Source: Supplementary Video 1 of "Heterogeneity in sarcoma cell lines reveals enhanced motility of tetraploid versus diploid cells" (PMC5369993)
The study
The authors study two human sarcoma cell lines, MFH152 and MFH137, derived from tumours positive for CINSARC, a signature of overexpressed genes that mostly control mitosis and chromosome integrity. They examine the cells' division, DNA content, migration and invasion, with non-transformed human IMR90 fibroblasts as the control here.

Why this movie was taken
It is part of the basic description of how the cell lines migrate as a group. Cells were grown to a confluent layer, scratched with a pipette tip, and filmed by phase contrast, with no fluorescent marker and no drug treatment. Three separately filmed cultures were cropped and stacked: IMR90 (top), MFH152 (middle), MFH137 (bottom). In each, the scratch is the vertical gap in the centre, with cell layers to its left and right. One image every 30 min; the printed clock (h:min) runs from 00:00 to 24:30. Scale bar 100 µm.

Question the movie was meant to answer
How do the cell layers on either side of the scratch behave over about a day, and does this differ between the three cell types?

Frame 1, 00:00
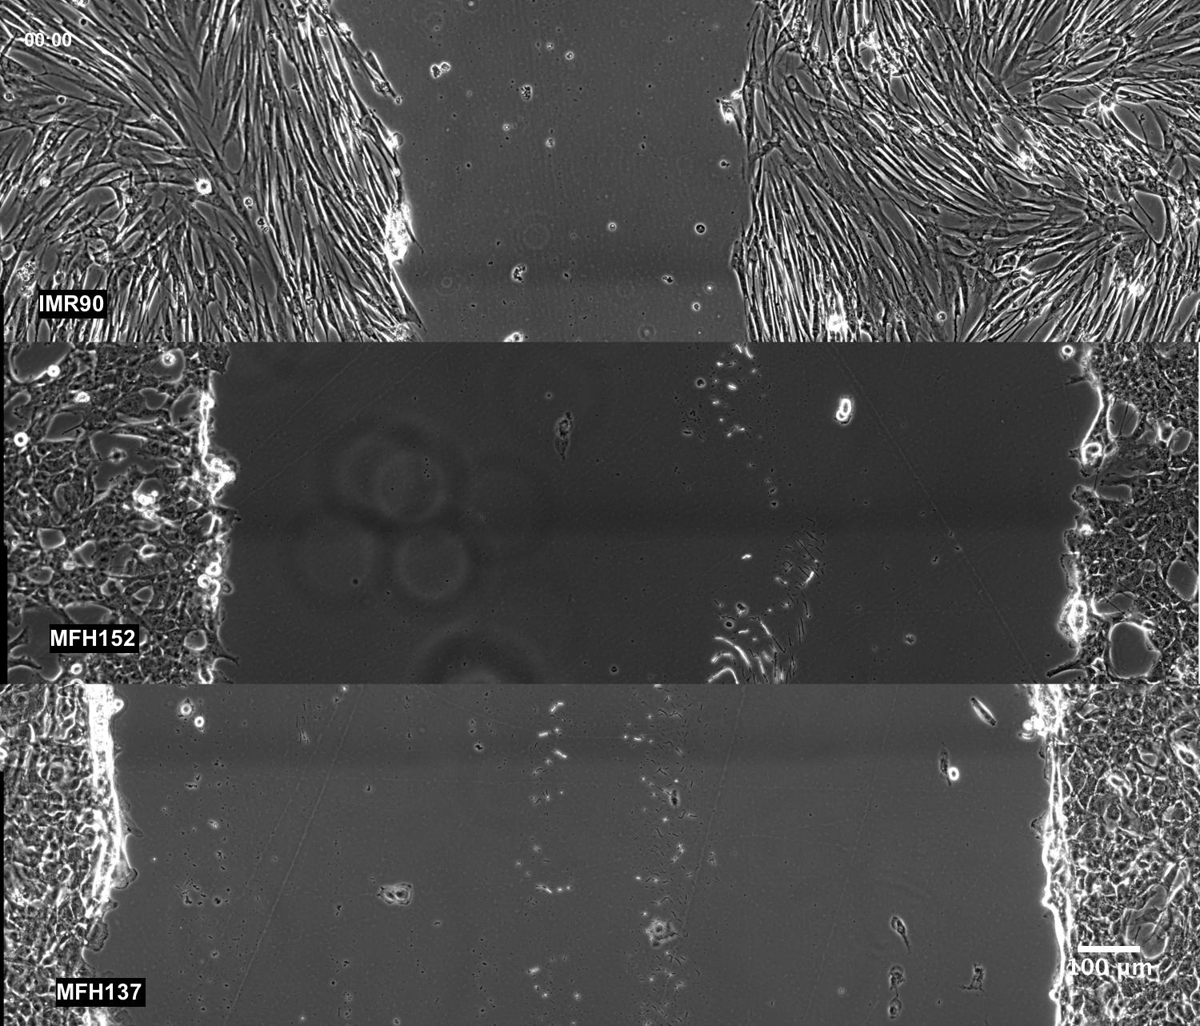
Each culture is a sheet of adherent cells that has just lost its neighbours along a scratch, and the film asks how each sheet uses the free space. In mesenchymal layers generally, a free edge releases contact inhibition of locomotion: Rac- and Arp2/3-driven lamellipodia extend outward, new integrin adhesions grip the substrate, and myosin pulls the cell body along. Whether cells advance together or scatter depends on their adhesion and alignment, and over a day division can also add cells.

At this point no sheet has substantially invaded its gap. IMR90 fibroblasts are long spindles packed side by side in swirling domains, the order expected of contact-guided fibroblasts, and many at the margin lie steeply along the wound, so they would probably have to turn to enter it. MFH152 cells form an irregular mesh with cell-free holes, so this layer is not fully closed. MFH137 cells are short and densely packed, and their margin is a thick, refractile ridge, probably cells peeled and folded back by the tip. Beyond it, a few thin, flat protrusions suggest that spreading is already starting. A few stranded cells survive in the sarcoma gaps.

The IMR90 gap is roughly 550 µm wide against about 1.4–1.5 mm for the sarcoma lines, so edge advance is a fairer comparison than closure.

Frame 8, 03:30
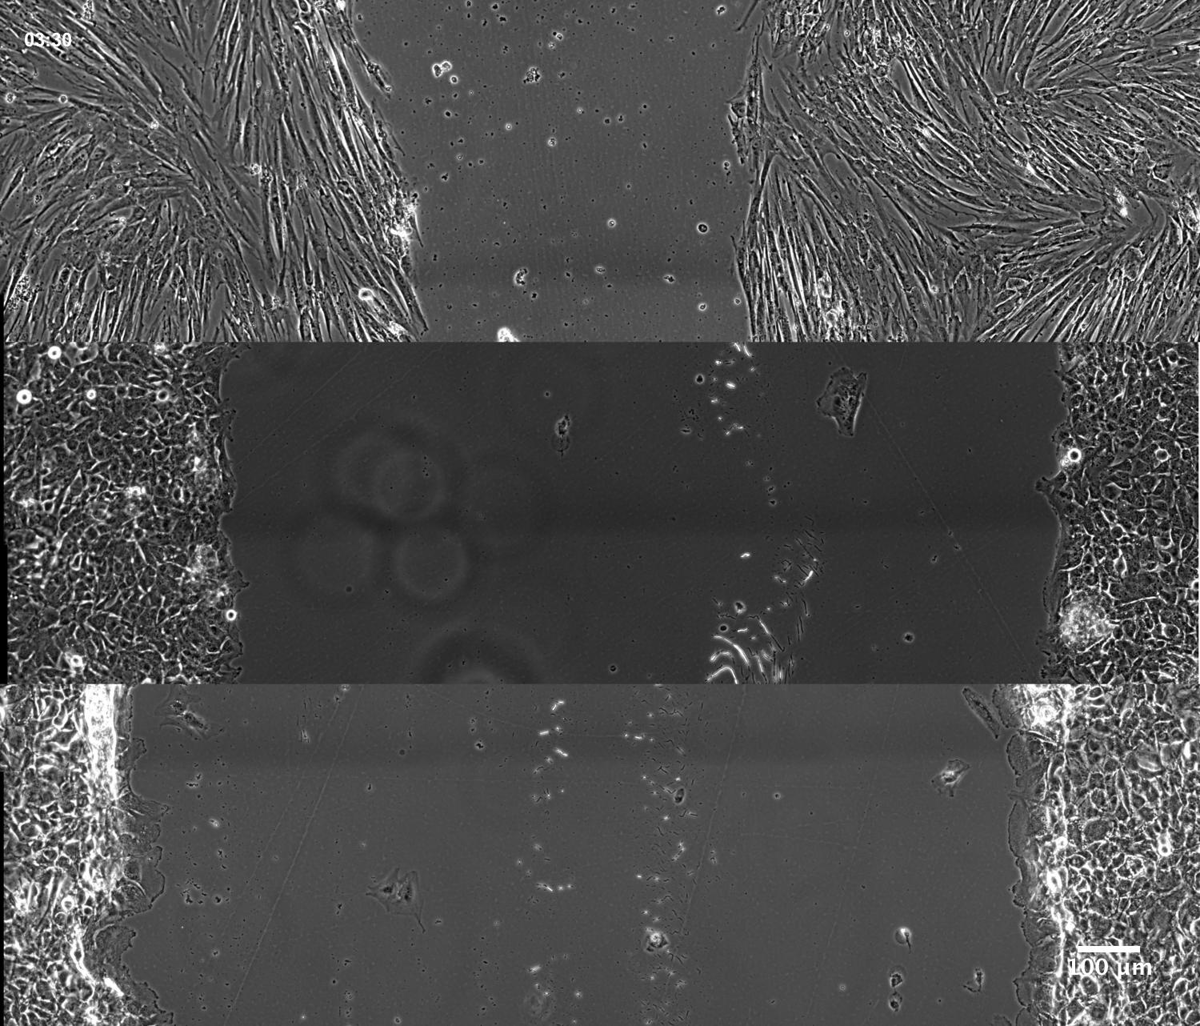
The sarcoma cells are mainly re-spreading, recovering attachment before any real migration. MFH152 cells extend over the holes in their own layer, sealing most within about two hours, while their raised margin flattens and moves little into the gap, about 0-25 µm on the left and 20-45 µm, locally more, on the right. That is too fast for division to explain; actin-driven crawling or release of retracted cells could do it. The holes may therefore have been temporary retraction after scratching rather than incomplete confluence. A rounded survivor in this gap also flattens between about 01:00 and 02:00, and by 03:30 it looks like at least two spread cells, so re-adhesion does not need the sheet.

MFH137 cells reach further, roughly 40-60 µm per side, through broad, thin, scalloped lamellae. The refractile ridge stays behind them, so the front is advancing largely by spreading, probably Rac/Arp2/3-driven, with little sign yet of bulk cell movement.

IMR90 fibroblasts barely advance. Their spindles remain aligned along much of the margin, with only a small local protrusion, consistent with a need to reorient first.

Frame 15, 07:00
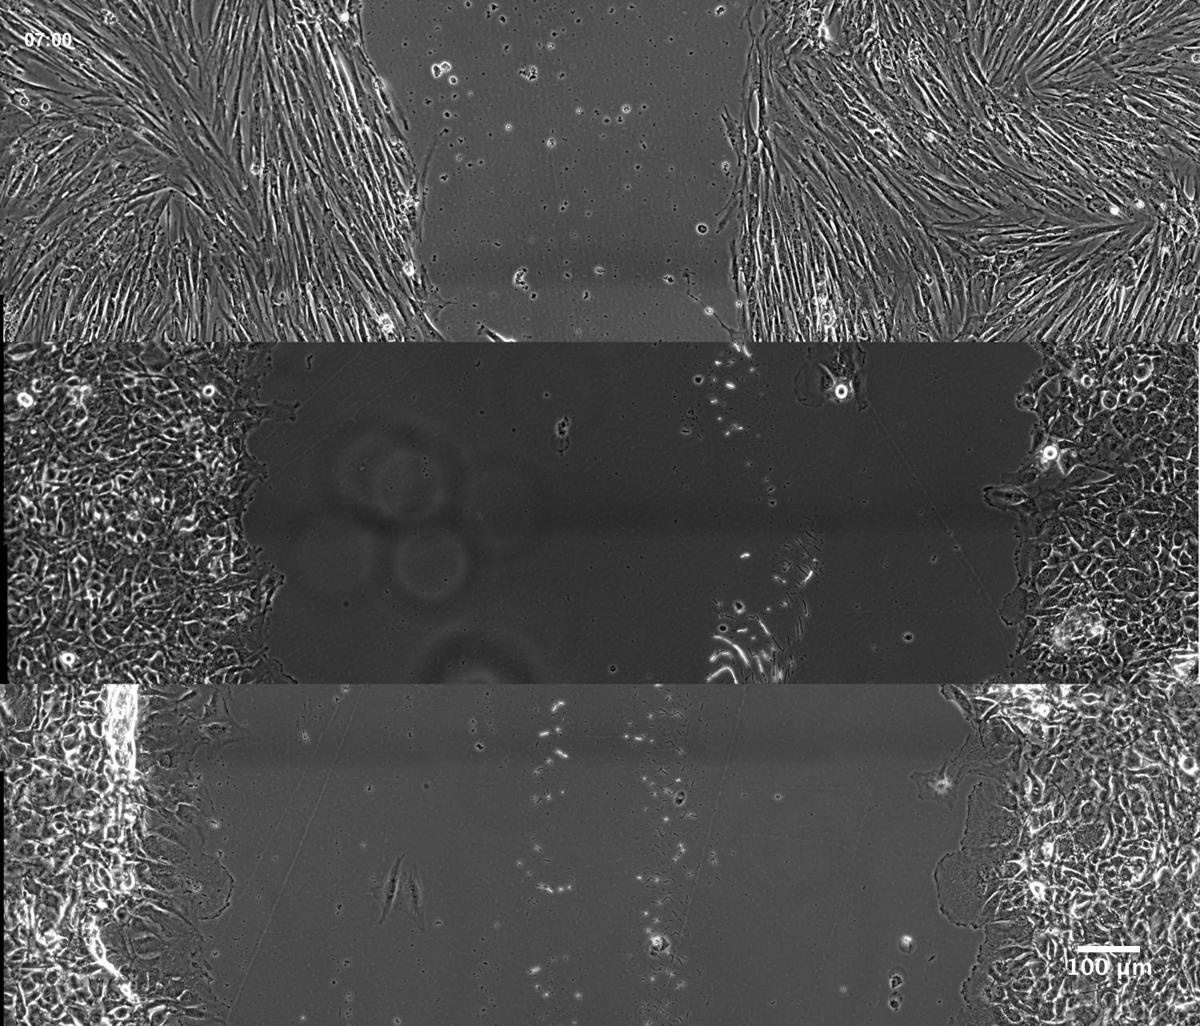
Both sarcoma layers have moved from re-spreading to crawling. MFH137 leads: its lamellae gain another 60-120 µm per side and, on the left, elongated cell bodies now stream into them past the ridge. On the right, the ridge has largely dispersed as cells move outward. Cells behind these fronts already drift outward at about 7-12 µm/h, so myosin contraction is probably drawing bodies toward adhesions made by the leading lamellae. The fronts also reach stranded survivors, which slightly boosts the apparent advance.

MFH152 advances about 35-75 µm, its once smooth margin becoming scalloped. One elongated cell now leads on the right, yet the sheet stays cohesive, and the cells behind both fronts drift outward too, at roughly 3-10 µm/h. A rounded cell at its left margin becomes a doublet around 04:30 and flattens by 05:00, consistent with division. The survivor in the gap is no longer alone: by 05:30 it has become a cluster of several spread cells reaching the edge of the field, through re-spreading of a clump, arrival of neighbours, or both. One cell of this cluster rounds at 06:30, perhaps entering mitosis. Such rare events cannot explain advance along the whole front.

IMR90 sheets remain aligned and nearly stationary; only a few slender cells separate from their margins, most still lying along the wound.

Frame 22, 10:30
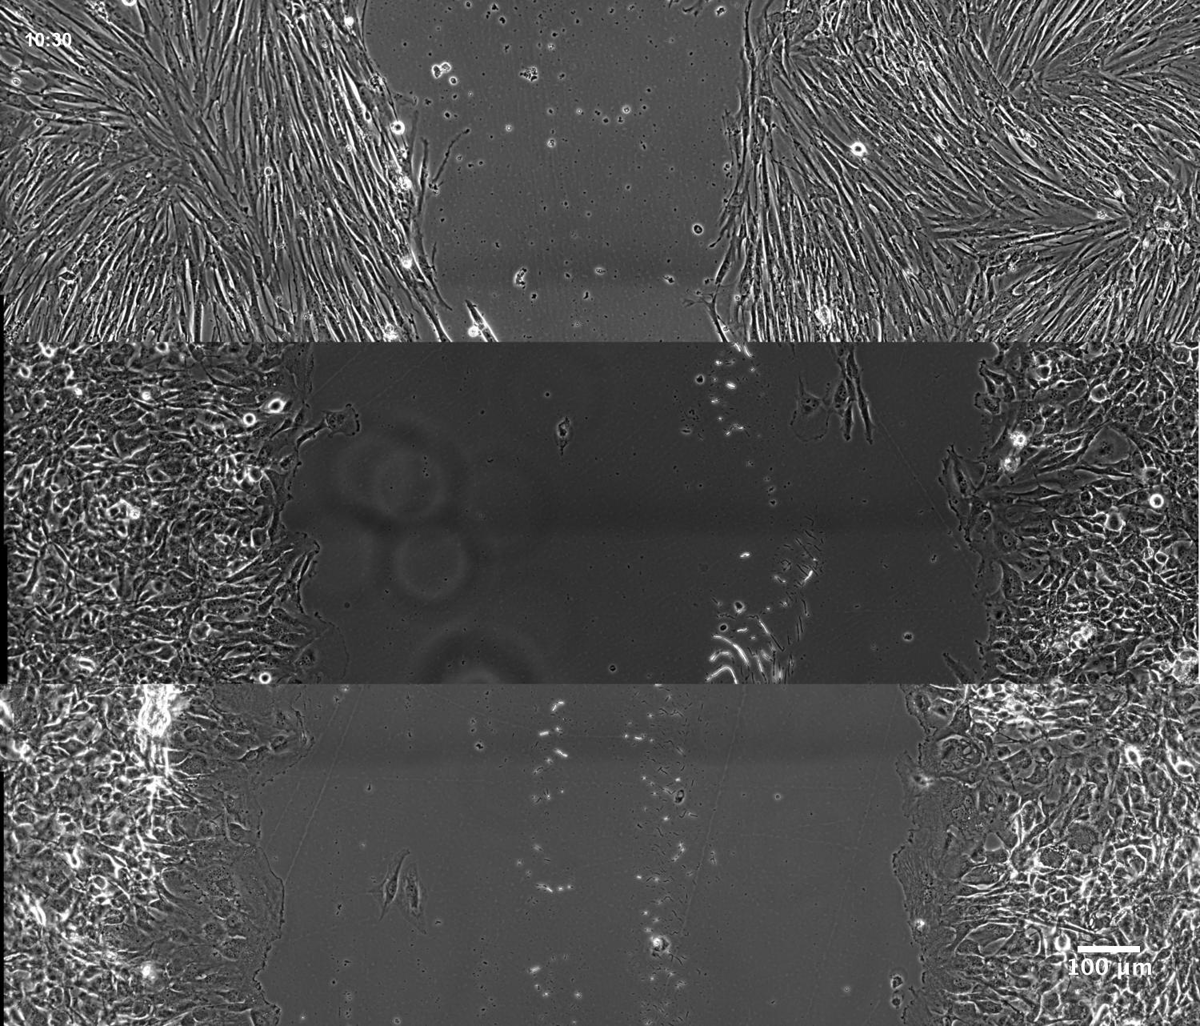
Both sarcoma sheets now move as bulk layers, with cells behind the front pulled along. In MFH137 the front gains about 75-105 µm per side, and the remaining left ridge shifts some 50 µm the same way while dispersing. Bodies are therefore translocating, but less than the edge, so leading cells keep flattening and spreading out. The isolated MFH137 pair barely moves although free space surrounds it, so contact with a sheet may help give movement its direction.

MFH152 speeds up to roughly 50-75 µm per side. Followers 100-300 µm behind its fronts, which had no preferred direction at 07:00, now begin to lie lengthwise toward the gap. A leader on the left advances about 90-100 µm with followers strung behind it, probably coupled through weak adhesions and traction. In the gap cluster, the cell that rounded at 06:30 has re-spread by 07:30. A rapid division would fit, but daughters cannot be told apart from the neighbours already there. The cluster then pulls out into elongated cells.

IMR90 edges gain only 20-40 µm locally, as slender cells slide off nearly parallel to the wound. A few rounded IMR90 cells may be dividing.

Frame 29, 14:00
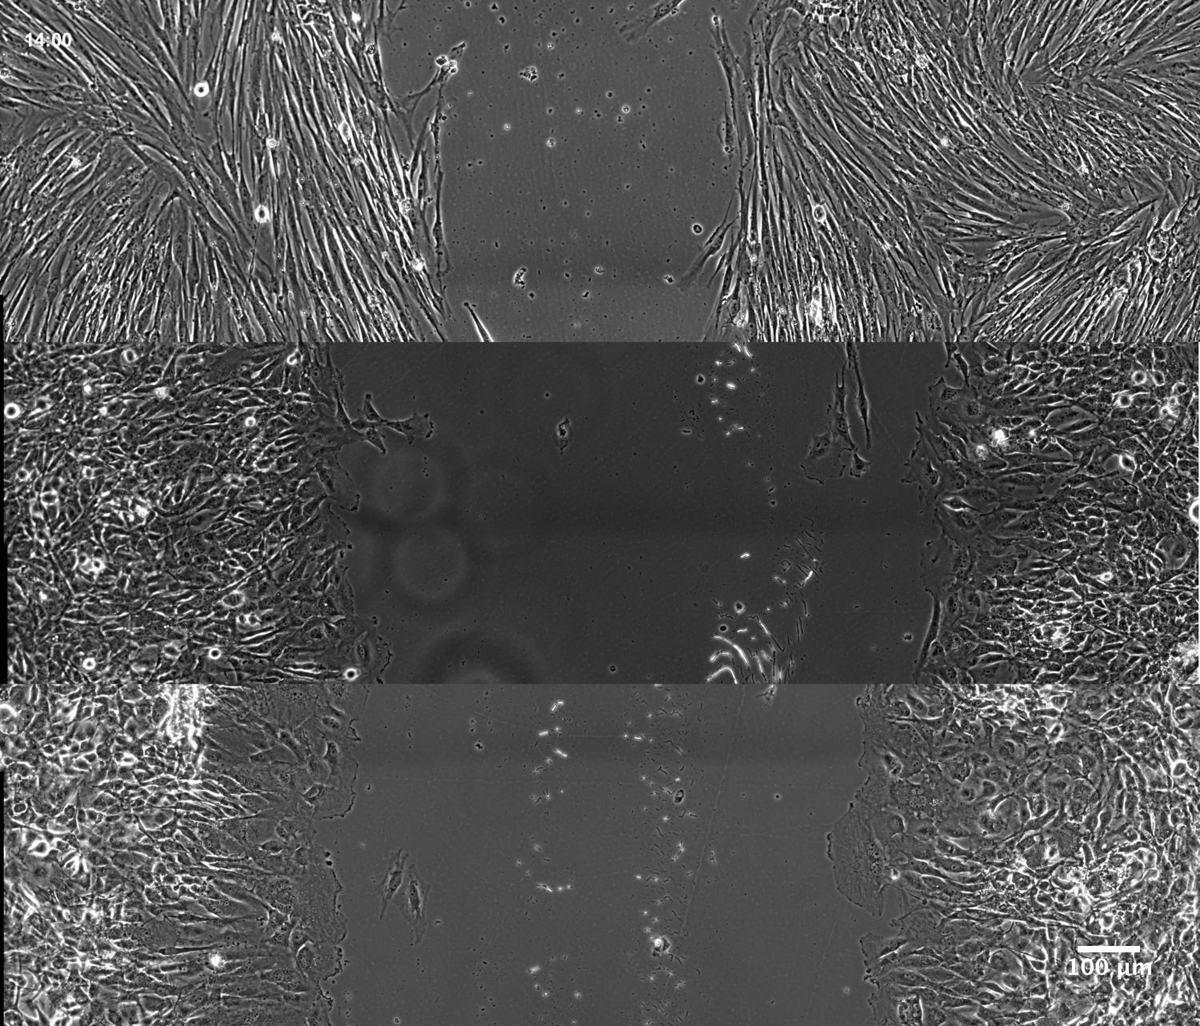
MFH152 holds the pace it reached by 10:30, while order spreads deeper into both sarcoma sheets. Its edge gains roughly 45-85 µm per side, close to MFH137's right front but behind its left. Cells 200-300 µm from the front, randomly oriented at 07:00, now mostly lie lengthwise toward the gap in both lines, and outward movement also reaches further back. In other tumour and epithelial sheets, stretching and then directed movement propagate backward from the wound edge (PMC4109844); traction through cell contacts could do the same here. The left MFH152 leader gains another 110 µm or so as its trail becomes a branched, multicellular strand still joined to the sheet. Rounded, refractile cells still dot the layer, including one near the left front, about as many as at 10:30. Many are probably mitotic, but their scatter argues against division driving the edge.

MFH137 gains about 75-110 µm on the left and 45-100 µm on the right. Elongated bodies fill the zone behind its lamellae, and the remaining left ridge moves about 50 µm, so bulk transport continues.

IMR90 edges gain only about 20-50 µm locally. A few cells now angle into the gap, but most remain parallel to it, so alignment probably still limits entry.

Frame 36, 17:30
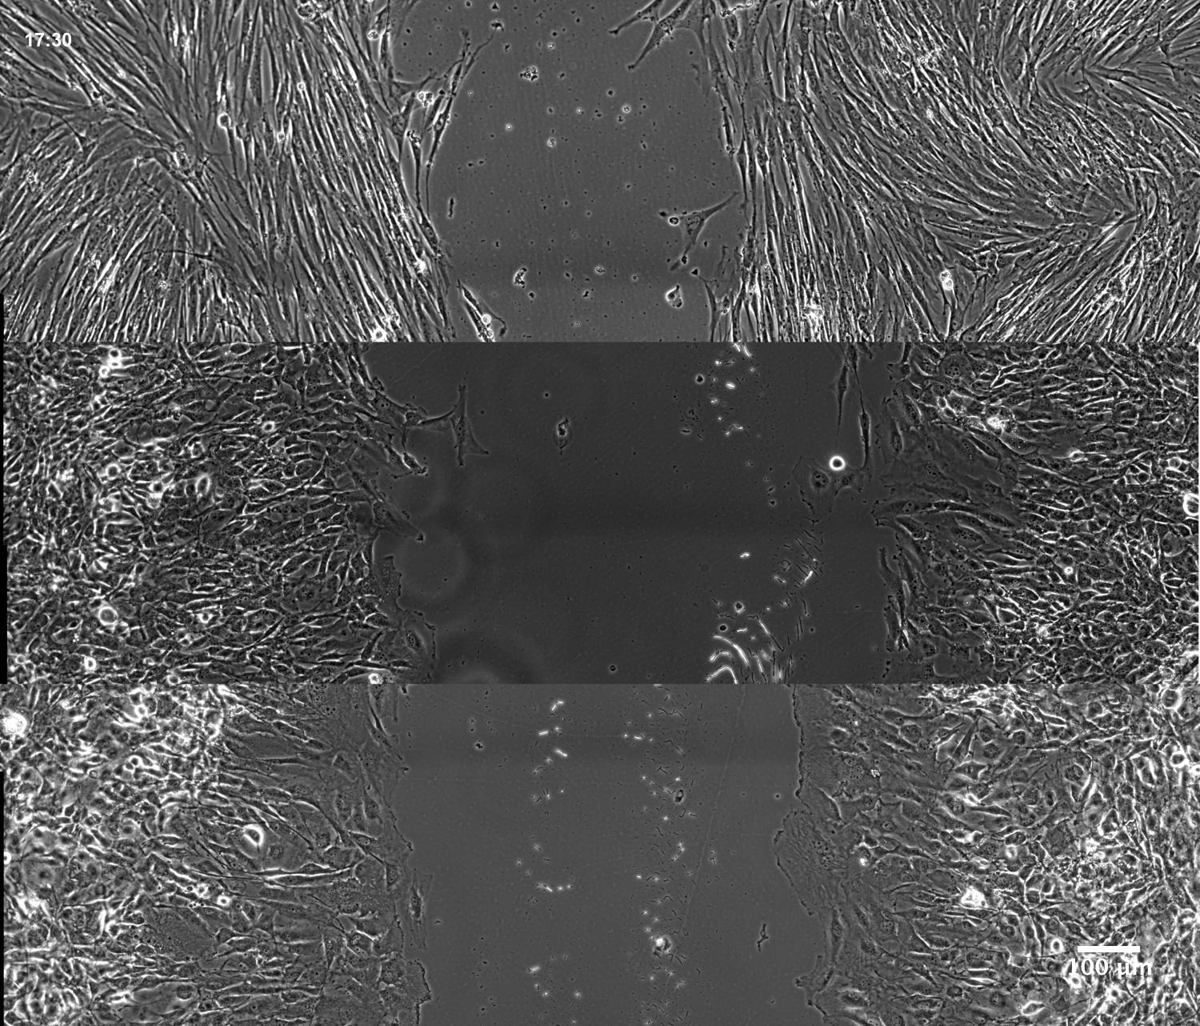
MFH152 now advances through several leader-like cells, while MFH137 keeps a broader, more continuous front. MFH152 gains roughly 60-105 µm per side, its fastest spell. The original left leader moves about 75-85 µm, no longer outrunning the sheet, as it spreads sideways at the end of a thin strand. New elongated cells protrude below it, so leading is probably a role that cells acquire at the free edge. On the right, bodies behind the front also align toward the gap, consistent with traction coupling, while some cells in the front row lie along the margin. A cell rounds at this front at 14:30-15:00, forms two apposed bodies by 15:30 and has flattened by 16:00, so it probably divided. In the small cluster just ahead of this front, another cell rounds by 17:30 and may be entering mitosis.

MFH137 gains about 75-120 µm per side, still led by thin lamellae, with elongated bodies following. Its left front reaches the nearly stationary isolated pair, locally inflating the advance.

IMR90 margins remain mostly aligned and advance little. A few branched or angled cells enter individually, so reorientation is possible but has not spread through the sheet.

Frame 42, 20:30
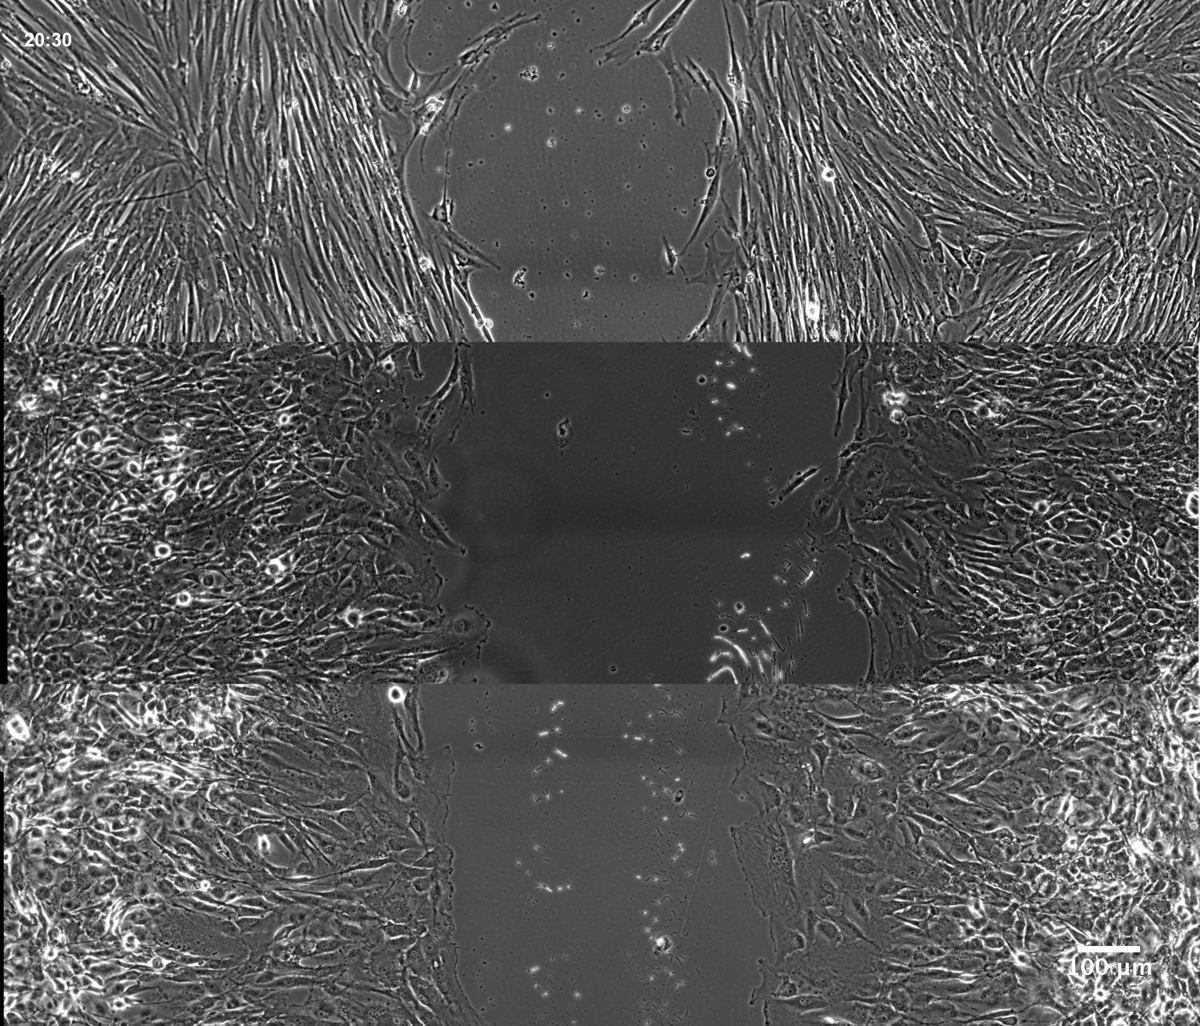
Division and migration now visibly coexist at the MFH152 front. The cluster cell that had rounded ahead of the right sheet becomes a doublet at 18:00 and two elongated daughters by about 18:30-19:00, so it was mitotic. Behind the original left leader, a cell rounds at 18:00, is a doublet by 19:00 and re-flattens by 20:00. The leader makes no net advance meanwhile; losing a follower's adhesion and traction may contribute, but this is one case. Not every rounding is so quick. A large cell just behind the right margin rounds from 18:00, is still round at 19:30, then breaks into irregular lobes by 20:00-20:30. Slow or multipolar mitosis would fit, but so would damage. The sheet still gains about 40-90 µm on the left, where neighbouring lamellae and elongated cells draw level, and up to 70 µm on the right, so crawling rather than a few divisions still drives the edge.

MFH137 gains roughly 60-105 µm per side, keeping its pace on the right and slowing somewhat on the left, with thin lamellae leading and elongated bodies following. The left front has absorbed the isolated pair.

IMR90 sheets remain aligned. More slender cells angle into the gap, one reaching about 80 µm further, but singly, so weak coupling or alignment probably still prevents a coordinated advance.

